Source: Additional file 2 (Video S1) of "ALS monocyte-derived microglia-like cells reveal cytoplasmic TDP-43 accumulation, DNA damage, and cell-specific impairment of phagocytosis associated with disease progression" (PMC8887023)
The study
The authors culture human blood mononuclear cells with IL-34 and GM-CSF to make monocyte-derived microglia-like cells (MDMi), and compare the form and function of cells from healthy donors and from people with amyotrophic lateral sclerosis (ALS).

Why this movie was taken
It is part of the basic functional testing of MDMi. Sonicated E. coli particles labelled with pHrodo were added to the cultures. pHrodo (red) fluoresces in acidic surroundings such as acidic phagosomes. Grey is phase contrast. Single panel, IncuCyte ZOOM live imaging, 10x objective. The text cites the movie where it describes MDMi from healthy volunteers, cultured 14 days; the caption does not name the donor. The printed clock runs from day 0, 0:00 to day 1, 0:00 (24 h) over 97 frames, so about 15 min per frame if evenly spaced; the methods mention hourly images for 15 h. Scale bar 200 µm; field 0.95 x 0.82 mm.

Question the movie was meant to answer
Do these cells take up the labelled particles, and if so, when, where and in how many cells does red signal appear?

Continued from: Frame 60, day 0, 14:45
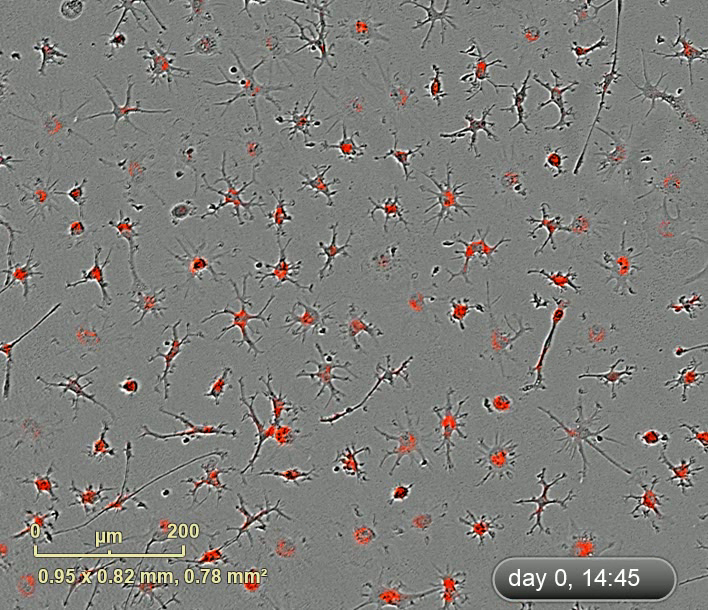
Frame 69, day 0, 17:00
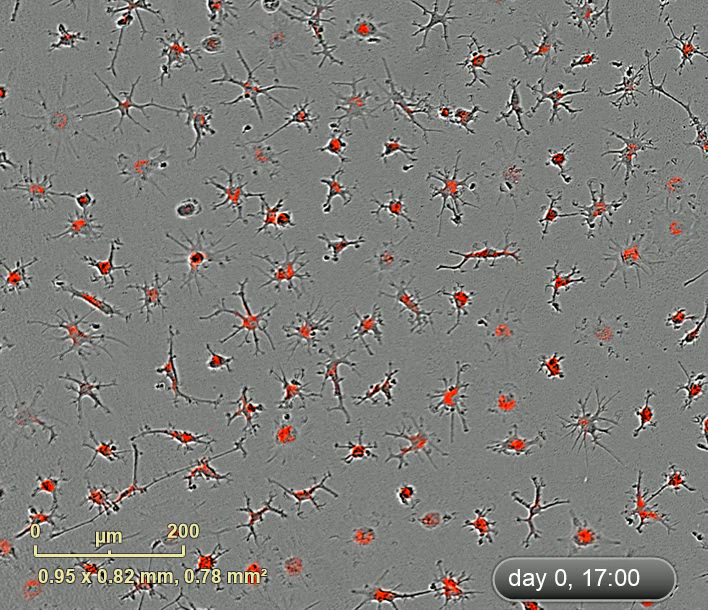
The MDMi keep a broadly steady pHrodo-positive share, with no clear second uptake wave, while their shapes remain reversible. At the centre-right, a loaded spindle shortens from about 120 to 85 µm by 15:00, stretches to roughly 140 µm by 16:00, then collapses to a compact, short-armed body by 17:00. Its separate cargo clumps gather again. Repeated protrusion and adhesion, followed by actomyosin contraction, would fit.

A loaded cell near the right edge rounds up at 16:00, regains a compact form by 16:15 and has short arms by 17:00, so this rounding is brief. At the upper right, a process over 200 µm long is gone by 17:00 and a short-branched cell occupies the body's place, probably after retraction. The granular tail nearby becomes a slender process leading to a labelled body, adding support for survival.

Loaded cells clustered below centre-left separate into distinct cells, so their contact was probably not fusion.

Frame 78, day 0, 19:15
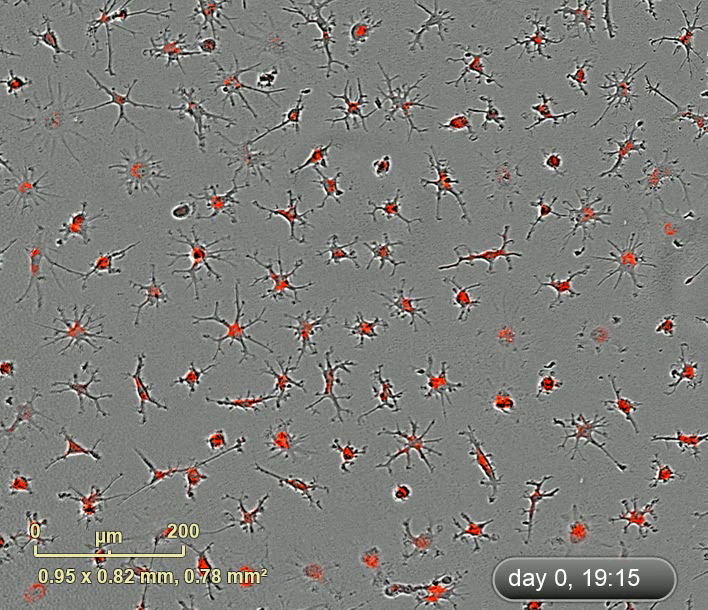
The MDMi retain acidified cargo in most cells with no clear new uptake wave, while contacts and shapes stay temporary. Toward the lower right, a small, rounded loaded cell appears beside a flat loaded cell at 17:45, overlaps it by 18:00 and shifts across it until they form one compact mass by 19:15. It is probably the rounded cell seen about 160 µm away at 17:30, so it may be loosely attached and drifting rather than crawling. Engulfment or fusion is unproven.

Below it, a loaded elongated cell turns, contracts to a compact body by 18:30, then re-extends into a spindle about 100 µm long by 19:15, carrying its cargo. Actomyosin contraction followed by polarised protrusion would fit. Two loaded cells nearby lose their linking process by 18:30, again arguing against fusion.

At the bottom, another linked pair changes abruptly after 19:00: one loaded body gives way to a beaded, almost unlabelled strip leading to its neighbour. Rapid retraction toward that neighbour or local damage could explain this. A pale branched cell remains weakly labelled yet keeps reshaping its processes.

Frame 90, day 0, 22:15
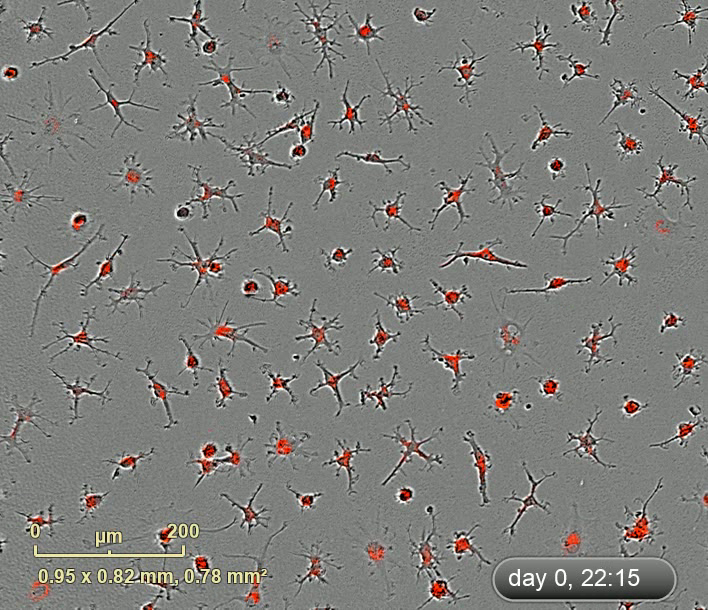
The MDMi still hold acidified cargo in most cells, with no clear new uptake wave, while adhesion and shape keep cycling. At the bottom, the beaded strip draws up to a granular, rounded, almost unlabelled body against its loaded neighbour by 19:45, then the two form one compact mass. The pair's combined signal is by then about a third lower and matches the neighbour's earlier signal alone. The strip's cargo was therefore not carried into the neighbour in acidified form, which favours the damage I left open; the neighbour may be clearing the remnant, although overlap hides this.

Below centre-left, a loaded elongated cell shortens against a branched neighbour by 19:45, stretches out again by 21:15 and is separate by 21:45, each cell keeping cargo. Contact here was therefore temporary, probably ended by adhesion release and contraction.

Flat cells can still rebuild processes: one right of centre is branched by 20:45 with its faint signal gathered centrally, and another at the upper right sharpens only between 21:45 and 22:15, remaining weakly labelled. Conversely, a loaded cell at the left is rounded by about 21:15 and stays phase-bright. The long-lived loaded sphere near the bottom also persists, without visible division or fragmentation.

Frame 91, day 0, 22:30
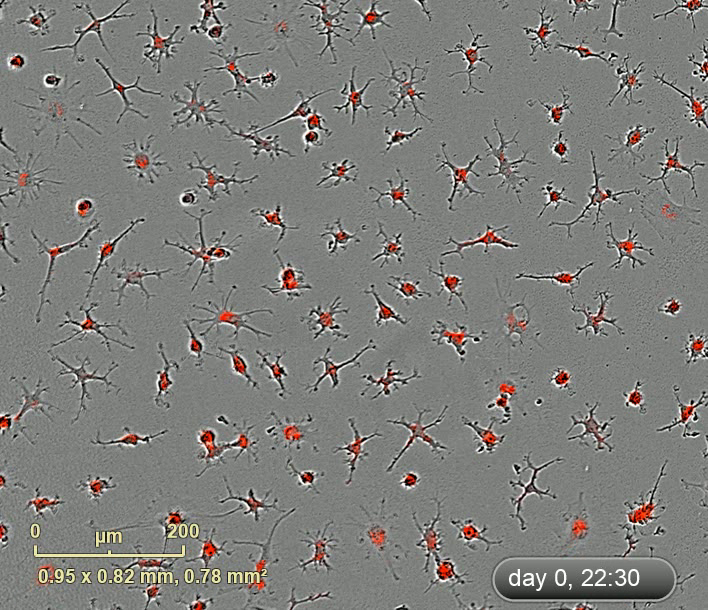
The MDMi keep their acidified cargo at a steady pHrodo-positive share, and several loaded cells contract within these 15 min. The whole field shifts by about 20 µm here, but both of the following contractions hold relative to neighbouring cells. Right of bottom-centre, an elongated cell about 100 µm long draws up toward its upper end and becomes a compact, short-armed body of roughly 55 µm, still loaded. Near the top centre, a thin horizontal cell shortens by about half toward its right end. Loss of adhesion at one end, followed by actomyosin recoil toward the end that held, would explain both.

Left of centre, a small rounded loaded cell that sat beside a branched neighbour now appears to lie over it, their signals stacked. Loose drift and overlap are likelier than fusion or engulfment, given earlier separations.

The phase-bright cell at the left and the long-lived sphere near the bottom persist with their signal, without visible division or fragmentation, so rounding can last for hours without visible breakdown.

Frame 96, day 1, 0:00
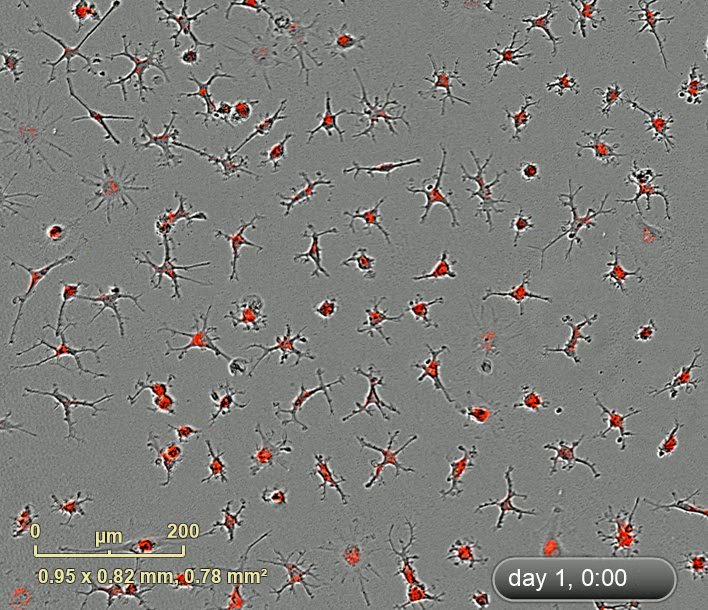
At 24 h most MDMi, about nine in ten, still hold acidified E. coli cargo, and the share does not visibly change over these 90 min. Recruitment came mainly in the first 4 to 5 h. The cells are now fewer and dimmer, however: the summed pHrodo signal is about 40% below its peak near 8 h, as cargo is degraded, loses acidity or leaves with lost cells; already loaded cells could still take up particles unnoticed.

The long-lived loaded sphere near the bottom is present at 23:30 but gone at 24 h, one 30-min step later. It probably detached, although death is possible. Below centre-left, a loaded elongated cell becomes compact by 23:30; by 24 h its place is empty and a similar small cell sits beside a loaded pair roughly 100 µm away. Contraction, loss of adhesion and drift would link these.

That pair has lost its connecting process, again arguing against fusion. Right of centre, a loaded spindle shortens steadily from about 100 to 55 µm, while its horizontal neighbour becomes three-armed. A flat star left of centre keeps fine radial processes to 23:30, then has fewer, thicker arms, probably through actin bundling and retraction. Cells therefore keep remodelling long after loading.

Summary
These blood-derived MDMi behave as mobile, adhesive phagocytes: they probably enclose E. coli particles by actin-driven engulfment, then acidify them with V-ATPase and lysosomal fusion, which makes pHrodo fluoresce. At 0:00 the cells are mostly branched and essentially dark. A few carry signal by 0:15, about 60% by 3:00, nearly 80% by 5:00 and about 90% from 17:00. Scattered specks gather into perinuclear clumps or rings, so phagosomes probably move inward. Cells in the lower part of the field load first; the upper third gains signal until about 10 h.

Many cells flatten within the first hour, before most carry signal. Later, loaded cells stretch, retract, round up and re-spread, carrying their cargo with them, probably through changing adhesion and actomyosin contraction. By 14:45, and more so at 24 h, compact branched cells predominate again, most with central cargo.

The summed signal peaks near 8 to 9 h and is about 40% lower at 24 h. Fewer cells remain, by roughly a fifth, and a typical positive cell is about a third dimmer. The late rise in positive share therefore reflects fewer dark cells rather than more positive ones.

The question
Yes: these MDMi very probably take up the particles and acidify them. Signal starts by 0:15, spreads fastest up to about 4 to 5 h, and reaches about nine cells in ten. It lies in cell bodies, often around the nucleus, sometimes at process bases, and moves with the cells; open substrate stays dark. The 0:00, 3:00, 4:15, 7:00 and 24 h frames show this best.

The movie answers timing and location clearly, numbers approximately, because flat, dark or overlapping cells are hard to count. Engulfment itself is not resolved, signal lags uptake, and no uptake inhibitor or particle-free control is shown. With mouse macrophages on the same imaging platform, cytochalasin D reduced the E. coli signal, which peaked at 4 and 24 h (PMC5012892); here there is one peak and no second wave. One field cannot represent all donors.

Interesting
First, the population goes from branched to flat to branched again while keeping cargo. This could be a transient sensing response followed by recovery, or an effect of handling. The late branching could also be a response in itself: other macrophages grow branched pseudopods within hours of sensing Gram-negative bacteria through TLR4 (PMC12402336). The shape change is clear, its cause unknown. Particle-free medium changes and TLR4 blockade would help, with shape measured in tracked cells.

Second, loss of signal tells more about cell fate than shape does. A sphere at the lower right re-spread by 10:30, and a granular cell at the upper right, almost dark at 11:00, later moved and regained signal. In contrast, two well-loaded cells lost essentially all signal by 9:30 and 10:15, became granular and did not recover; a third probably did so near 19:15. Lysosomal rupture or lytic death is likely, but unproven. A membrane-impermeant death dye with a lysosomal pH probe, imaged every minute, would test this.

Third, uptake is uneven: at 7:00 many well-branched cells are nearly dark beside heavily loaded flat ones, yet other branched cells are loaded, and the upper field lags the lower. Particle encounter, receptor levels or acidification speed could differ. After 10 h the upper third keeps its signal while the lower third loses about a third, so uniform bleaching alone cannot explain the decline. A pH-insensitive particle label and receptor staining in tracked cells could separate these.

